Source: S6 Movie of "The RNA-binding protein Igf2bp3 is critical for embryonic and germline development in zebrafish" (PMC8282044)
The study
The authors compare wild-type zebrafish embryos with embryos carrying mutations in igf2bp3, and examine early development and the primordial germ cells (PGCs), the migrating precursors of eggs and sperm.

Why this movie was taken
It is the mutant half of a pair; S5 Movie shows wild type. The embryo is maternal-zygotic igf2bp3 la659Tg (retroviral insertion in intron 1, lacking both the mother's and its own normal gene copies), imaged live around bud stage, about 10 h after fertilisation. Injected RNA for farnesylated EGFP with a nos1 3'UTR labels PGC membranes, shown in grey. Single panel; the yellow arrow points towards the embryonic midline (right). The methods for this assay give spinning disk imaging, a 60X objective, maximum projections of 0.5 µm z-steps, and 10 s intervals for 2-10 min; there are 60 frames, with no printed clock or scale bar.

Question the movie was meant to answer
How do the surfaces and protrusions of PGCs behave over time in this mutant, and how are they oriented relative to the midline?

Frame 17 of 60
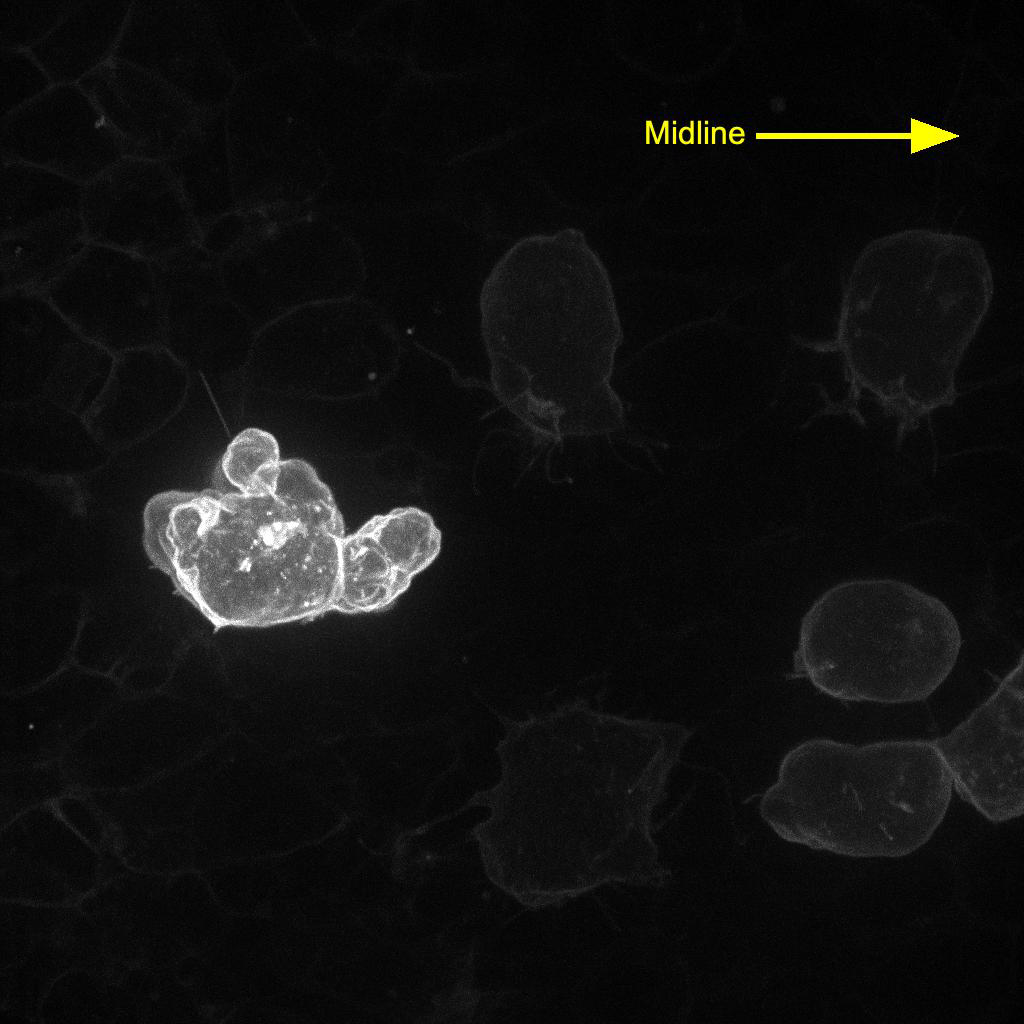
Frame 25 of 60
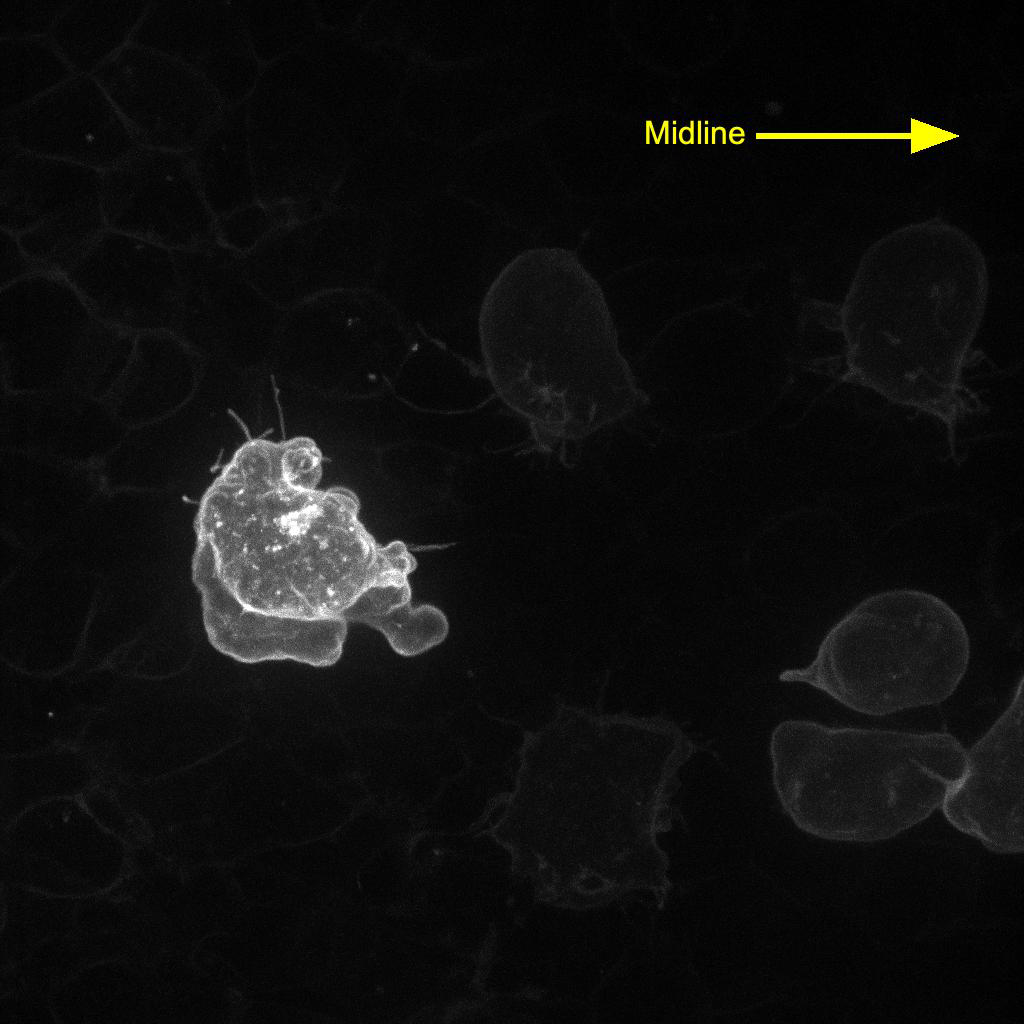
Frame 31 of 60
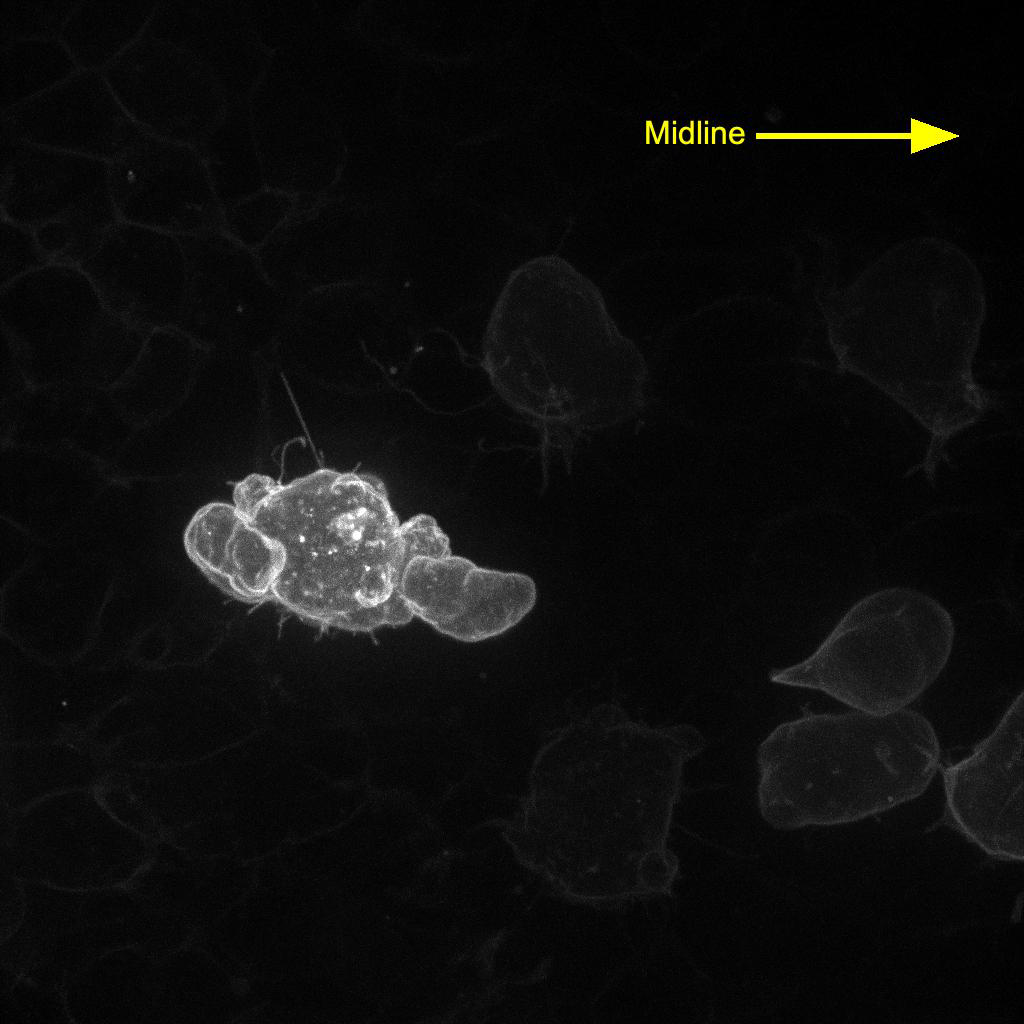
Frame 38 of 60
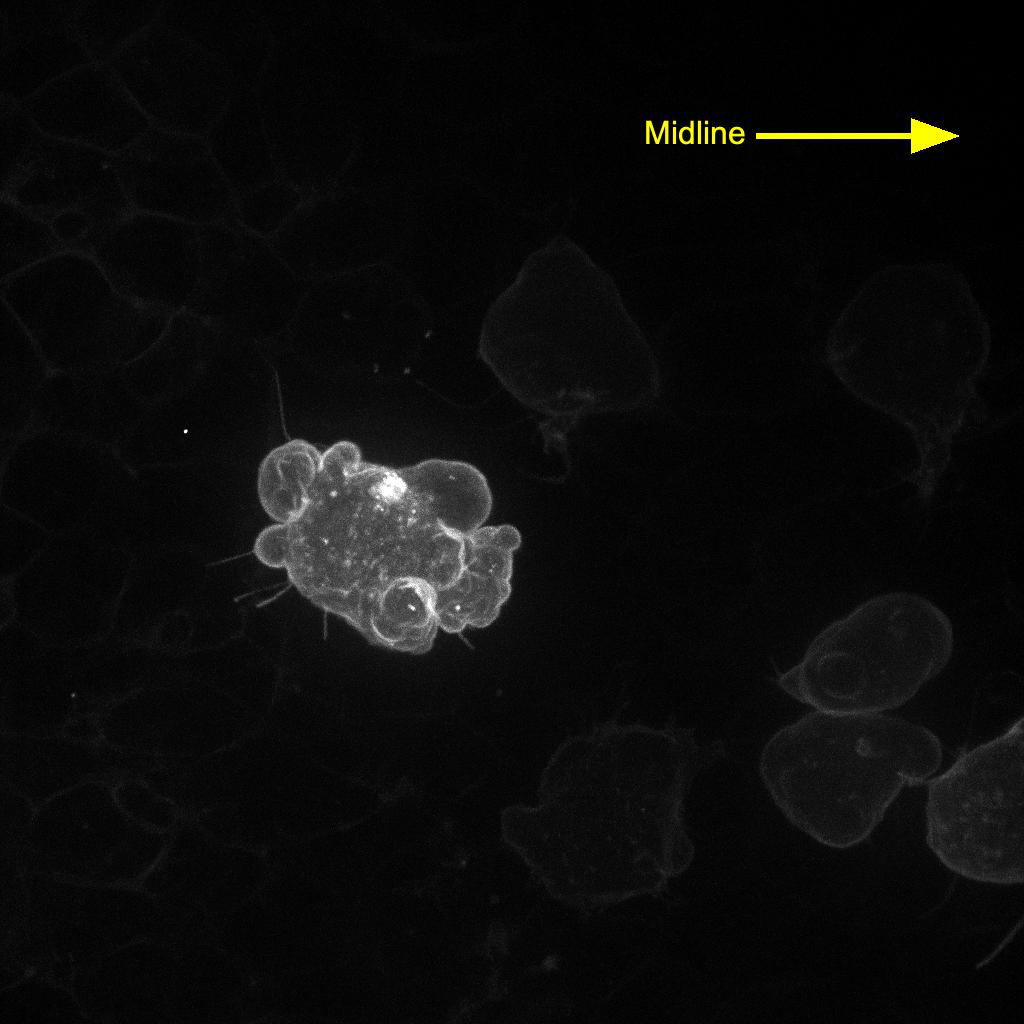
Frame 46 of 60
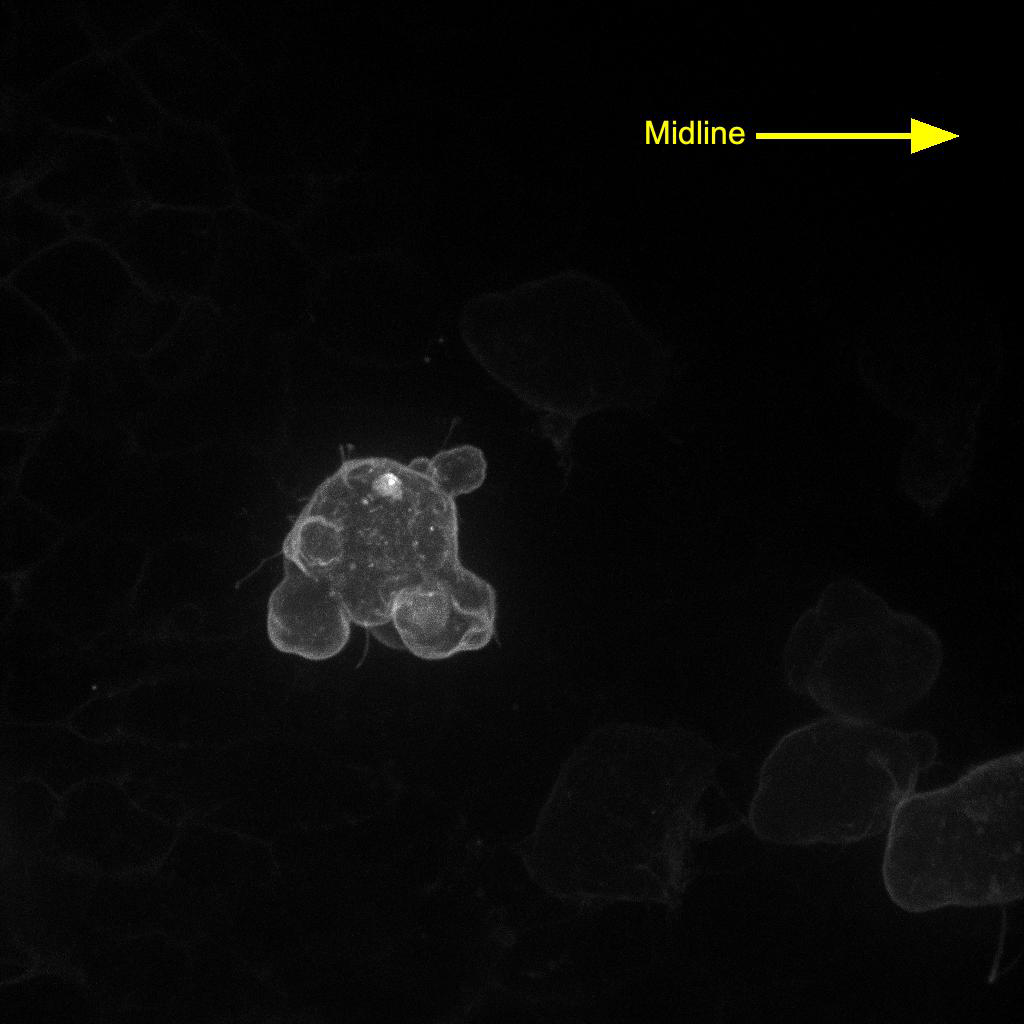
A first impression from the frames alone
The PGC's own advance looks like one burst (about frames 25 to 38); after that it is carried with, or lags, the tissue. Seen: a tiny speck behind the PGC can be followed by eye from about frame 17 to 60, drifting smoothly toward the midline. From frame 17 to 25 the PGC's internal membranes and the speck move about equally. From 25 to 38 the PGC moves roughly four times as far as the speck. From 38 to 60 the speck moves about twice as far as the PGC's membranes, and the spiny loose cell moves about as far as the PGC. Inference: this sharpens the summary's whole-movie displacement into one motile episode followed by passive transport or slippage. It matters because blebbing stays vigorous in both phases, so bleb activity alone does not set migration; coupling to the surroundings or polarity might. Caveats: these are rough contact-sheet estimates, and the speck may lie in another plane.

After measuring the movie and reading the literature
Blebbing germ cell runs, pauses, then moves again
In the one mutant germ cell that could be followed, subtracting the drift of the surrounding tissue leaves a dash of about nine frames towards the midline, a stall during which its surface kept bubbling, and then a further move, which resembles the run-and-pause behaviour already described for normal fish germ cells.

First, what is missing. This is one mutant germ cell in one projection. The deciding tests, 3D tracking against somatic nuclei, a polarity marker, and run lengths in many cells of both genotypes, cannot be run on these movies.

A germ cell can change position because it crawls or because the tissue moves. The first reader proposed that this heavily blebbing cell crawled once, then rode or slipped. I tracked it four ways and registered the somatic membrane network around it.

The burst is real in this cell. Neighbouring tissue drifts midline-ward at 1.5-2.0 px per frame for most of the movie, while the cell moves at 7-8 in frames 25-38. After subtraction, all four estimates place the run at about frames 24-33, at about 7 px per frame in x against about 1 before and after; a steady-drift noise null matched this in 0 of 150 trials. The cell was not wholly passive before: with vertical motion included it already moved at 2-3 px per frame.

The later part is only partly as described. In frames 33-48 the mean position is nearly still relative to tissue (0.35 px per frame), while blebs still make up about a quarter of the outline. So, in this cell, bleb amount alone did not set advance. The continued lag, however, depends on a speck that slides past cell outlines and gains about 34 px on the tissue. In frames 48-60 the cell moves again at about 5 px per frame, mostly down the image; dimming weakens this segment.

One tracked wild-type cell in S5 also alternates: 3.8, 0.9, 4.0, 1.7 px per frame in comparable windows, while nearby tissue changes smoothly. The other movies opened are too slow to resolve runs.

The paper reports non-oriented blebbing in S6 and plots one-minute displacement, speed and straightness; I found no run phases or tissue correction. The phenomenon is known: germ cells alternate polar phases, advancing relative to neighbours, with apolar, non-migrating ones that protrude all round. E-cadherin work also separates blebbing from directed progress.

Inference, about 75%: ordinary run-pause behaviour. Bleb direction is weakest in the stall (0.28-0.30) and stronger in both movements (0.41, 0.45), but strongest of all (0.54) in frames 1-17 when midline advance was slow, so the link is loose. Polarity, coupling and any effect of the mutation are untested.

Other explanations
1. One burst, then passive carriage or lag throughout (the reader's version), about 10%. FOR: f33-48 relative speed 0.35 px/frame, and slight lag in f38-48 on most estimates. AGAINST: f48-60 about 5.4 px/frame; the lag to f60 rests on a speck that is not tissue-locked.
2. Shape change or internal rearrangement mistaken for motion, about 5%. AGAINST: same knots in 4 of 4 estimates. FOR: serious for f38-60, where estimates differ by about 40 px in x.
3. Mutation-specific failure of coupling (blebbing without traction), about 5%. FOR: blebbing persists in the stall. AGAINST: a wild-type cell also stalls and apolar phases do so normally. Coupling was not measured.
4. Stage or focus drift making the burst, about 2%. AGAINST: ring tissue stays at 1.75 px/frame in f24-33. Focus loss could distort f48-60.
5. Second PGC arriving pushes or alters tissue or the first PGC's late movement, about 3%; untested.

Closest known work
NEAREST, PMC8260996 (opened, passages): review of zebrafish PGC migration. Same: polar phases move the cell relative to neighbours; apolar phases protrude all round without migration. Left as new: only that one MZigf2bp3 cell shows a similar sequence, which is a descriptive detail.
PMC7588466 (opened, passages): reduced E-cadherin function increases and spreads blebbing and lowers straightness without significantly altering mean speed; PGCs in cell-free matrix bleb extensively and apolarly. Same: bleb activity separable from advance. Differs: another perturbation.
PMC12967139 (opened, passages): later loss of PGC motility with falling bleb frequency and polarity. Differs: lasting, 24-36 hpf.
PMC10110502 and PMC5010735 (abstracts only): protrusion type by tissue; run-tumble in mesendoderm progenitors.

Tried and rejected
First tile tracker returned nothing, replaced by an FFT version; one script failed on syntax and was rerun. First spot tracker jumped to other membranes after about f43 and was replaced by an anchored tracker checked by eye; its anchors were hand-placed, so it is not an independent witness, and the three outline-based estimates carry the result. Hand seeds for most specks failed. Many automatic point tracks were texture. Spiny and dim-cell centroids unstable. S2-S4 tracks vary in speed (for example S2 medians 1.7-5.4, S4 1.1-1.6 px/frame, each at its own scale), but clusters merge and runs are unresolved. Pixel size is not printed, so no physical speeds are given.

